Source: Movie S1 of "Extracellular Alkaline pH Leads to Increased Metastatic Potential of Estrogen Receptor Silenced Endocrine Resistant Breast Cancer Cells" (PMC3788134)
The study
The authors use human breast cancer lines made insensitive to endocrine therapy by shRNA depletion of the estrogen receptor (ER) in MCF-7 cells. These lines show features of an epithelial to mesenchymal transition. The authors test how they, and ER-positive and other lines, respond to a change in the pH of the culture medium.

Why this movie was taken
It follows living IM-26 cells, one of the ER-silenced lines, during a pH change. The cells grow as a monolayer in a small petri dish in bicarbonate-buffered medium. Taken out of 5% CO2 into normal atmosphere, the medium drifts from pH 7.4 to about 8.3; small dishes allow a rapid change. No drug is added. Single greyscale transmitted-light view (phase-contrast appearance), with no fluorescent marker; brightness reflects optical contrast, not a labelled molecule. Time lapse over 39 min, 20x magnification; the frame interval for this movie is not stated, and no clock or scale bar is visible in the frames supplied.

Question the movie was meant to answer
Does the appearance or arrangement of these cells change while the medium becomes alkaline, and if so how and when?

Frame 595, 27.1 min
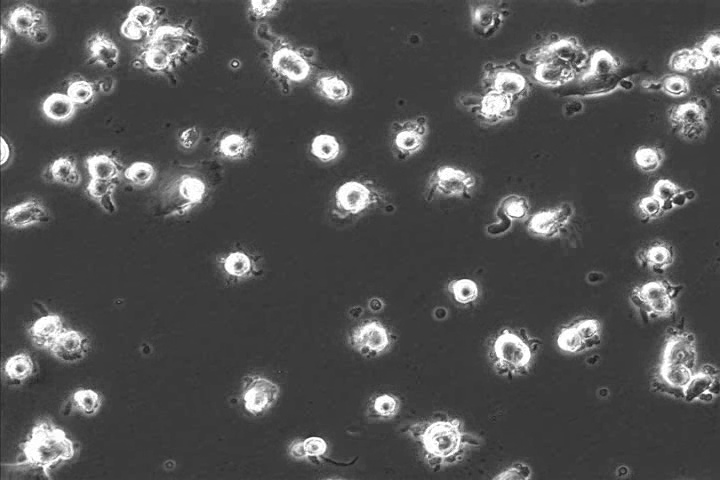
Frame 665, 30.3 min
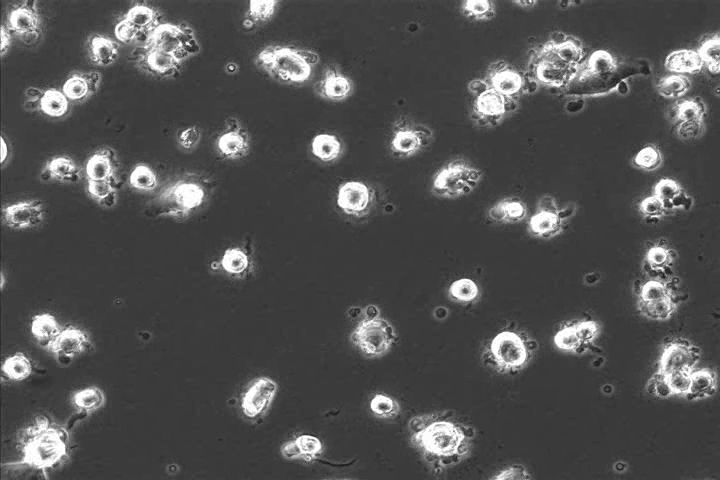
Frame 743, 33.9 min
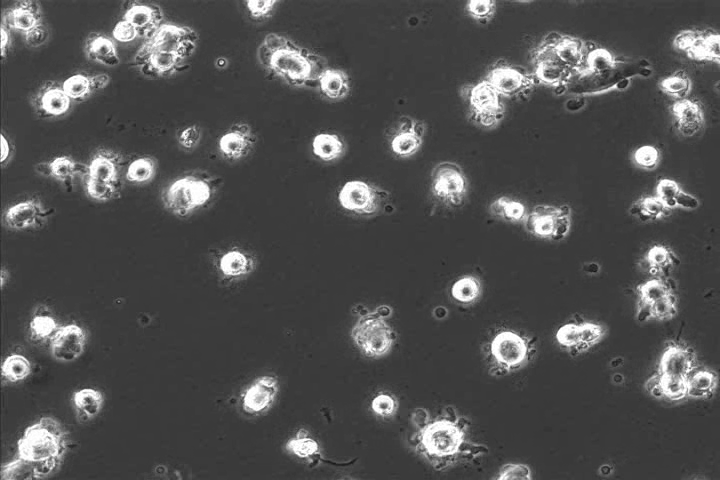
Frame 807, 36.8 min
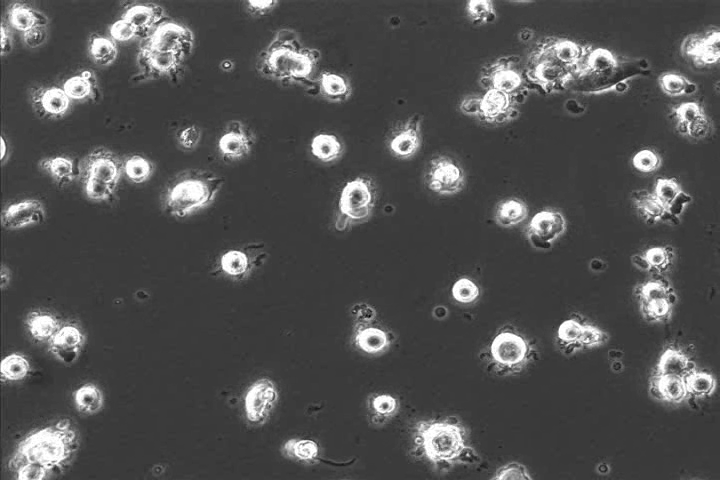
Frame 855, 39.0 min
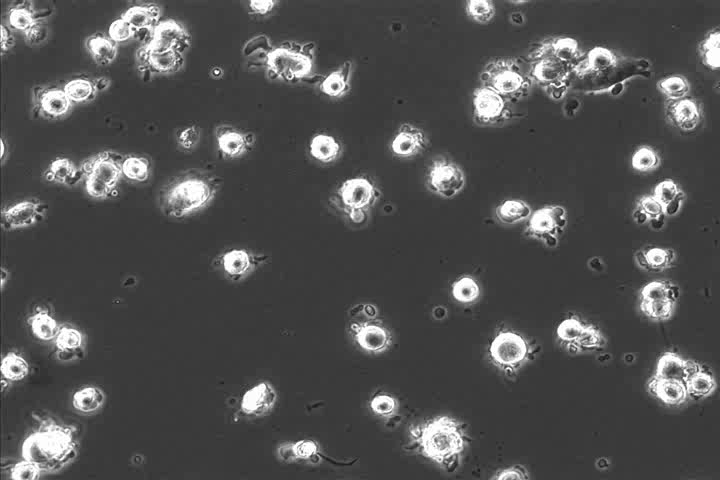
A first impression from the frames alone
One cell keeps, and makes more distinct, a polarised lamella while its neighbours collapse. Seen: this cell keeps a sharp lower margin all through the movie. A faint dark fan lies beside it, away from the cluster, from the first frame. At about 25-29 min the sheet becomes distinct along that fan and ends in a blunt dark tip, which later carries two knobs. Inference: alkalinisation, if it is the trigger, does not abolish adhesion or spreading in every cell. The cell may be re-using a pre-existing adhesive track or a very thin old process. Alternative: a thin sheet was always there and only thickened into contrast as the cell contracted, so no new spreading occurred.

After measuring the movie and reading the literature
A pinned cell process thickens without growing
While its neighbours round up in alkaline medium, one breast cancer cell keeps a thin process whose tip stays in the same place; late in the movie the process appears to thicken and so becomes visible, rather than growing outwards.

The tests that would settle this, adhesion imaging, a pH 7.4 control and a second field, cannot be run on these files, and two automatic controls for edge tracking failed. What follows concerns 1 cell in 1 movie.

As the medium turns alkaline, the IM-26 cells in view retract, round and bleb. One cell at the outer side of the upper-right cluster does not fully do so. The first reader saw its faint fan become a distinct sheet with a blunt, later two-knobbed, tip.

That description is right. The fan is visible in frame 1 and two-pronged from about frame 31. By eye it is the one clearly spread lamella left at frame 855; another late cell gave way between about frames 503 and 743.

The outer edge does not advance. Its steepest point is at x 648-653 in 29 of 29 windows, within a limited search range, and the late knobs sit on the old prongs. Wider kymographs show a vertical tip line while other edges move. What rises is the halo beside the tip, from about 4 to 16-19 grey levels after frame 620, as a lobe of the cell body moves into the fan. Peak darkness is less clear: with another background patch it was as strong early, and a knob was already present at frames 31-81. So the reader's test against new outward spreading is met, and thickening of an old process is the better reading. Continued adhesion is inferred, and pH as cause is untested.

Processes with dark tips are seen in these cells during normal growth. Tethered retraction fibres, and advance along them, are known from mitotic rounding. This is a small case of a known kind.

Two matters about the source weigh more. Movie S2, presented as recovery at pH 7.4, is Movie S1 in reverse: all 412 decoded frames match at r 0.991 or better in opposite order. It is neither a repeat nor evidence of recovery; Figure 1D appears to show another field. A file error is possible; the files do not say. Time direction then rests on Figure 1C, whose order agrees with S1; a pixel test did not confirm it. Second, the 39 min scale does not fit: Figure 1C's 22 min panel is at frame 161 and its 39 min panel near frames 265-287, which with 121 distinct images implies about one image per minute and 120 min in all. The thickening would then fall at about 76-90 min.

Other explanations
1. New protrusion or respreading along an old track: about 15%. For: the lobe advances into the fan. Against: the outer tip moves no more than about 5 px (checks for the wide view).
2. Focus, exposure or compression: about 5%. For: the particle window's bright measure changes early, and background falls from 87 to 66 in the first frames. Against: both particle measures are flat across the late step.
3. The process belongs to an overlying neighbour: about 5%. Against: lobe and process look continuous in frames 561-841. The cluster overlaps, so it is not fully excluded.
Separate from these, time order: S2 shows the same images in the opposite order, so at least one label is wrong. S1's order matches Figure 1C, and the early brightness transient and slowing drift suit a recording's start (inference). A dark-step skewness test did not support the expected bleb asymmetry in S1 order (+0.60, negative expected), so direction is not proved by pixels. If S1 were the reversed one, the process would thin at a fixed tip; the fixed tip holds either way.

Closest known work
Nearest: PMC10165398 (opened by passages): HeLa cells rounding after Accutase leave retraction fibres; fibre tips stay in place in mitotic rounding but slip after Accutase. Same: a process left attached while the body contracts. Differs: no alkaline medium, thin fibres, and nothing in the passages read on late refilling of a pinned process.
PMC7614879 (opened by passages): retraction fibres tethered at their tips keep a memory of shape and guide respreading. Same: fixed tips, advance along an old footprint. Differs: mitosis.
PMC3788134 (source, opened): reports rounding of the population only.
PMC3119661, PMC5344302, PMC9337749: search openings only.
Left as new: 1 cell in which a pinned process fills late during alkaline contraction.

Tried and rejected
Threshold tip tracking on the band minimum jumped between 634 and 669 px as neighbour halos and the gap behind the knobs crossed threshold; replaced by a steepest-edge measure in a limited window and prong profiles. Texture-extent tracking saturated at the window edge for the fan and failed to follow cell X's visible rounding. The edge tracker on two other cells failed as a positive control. Arrow-of-time skewness of dark steps was +0.60 (95% interval 0.32-1.07), opposite to the sign expected for fast-growing dark blebs; taken as uninformative because halos and moving debris also contribute. S2 rejected as a repeat: same images reversed.

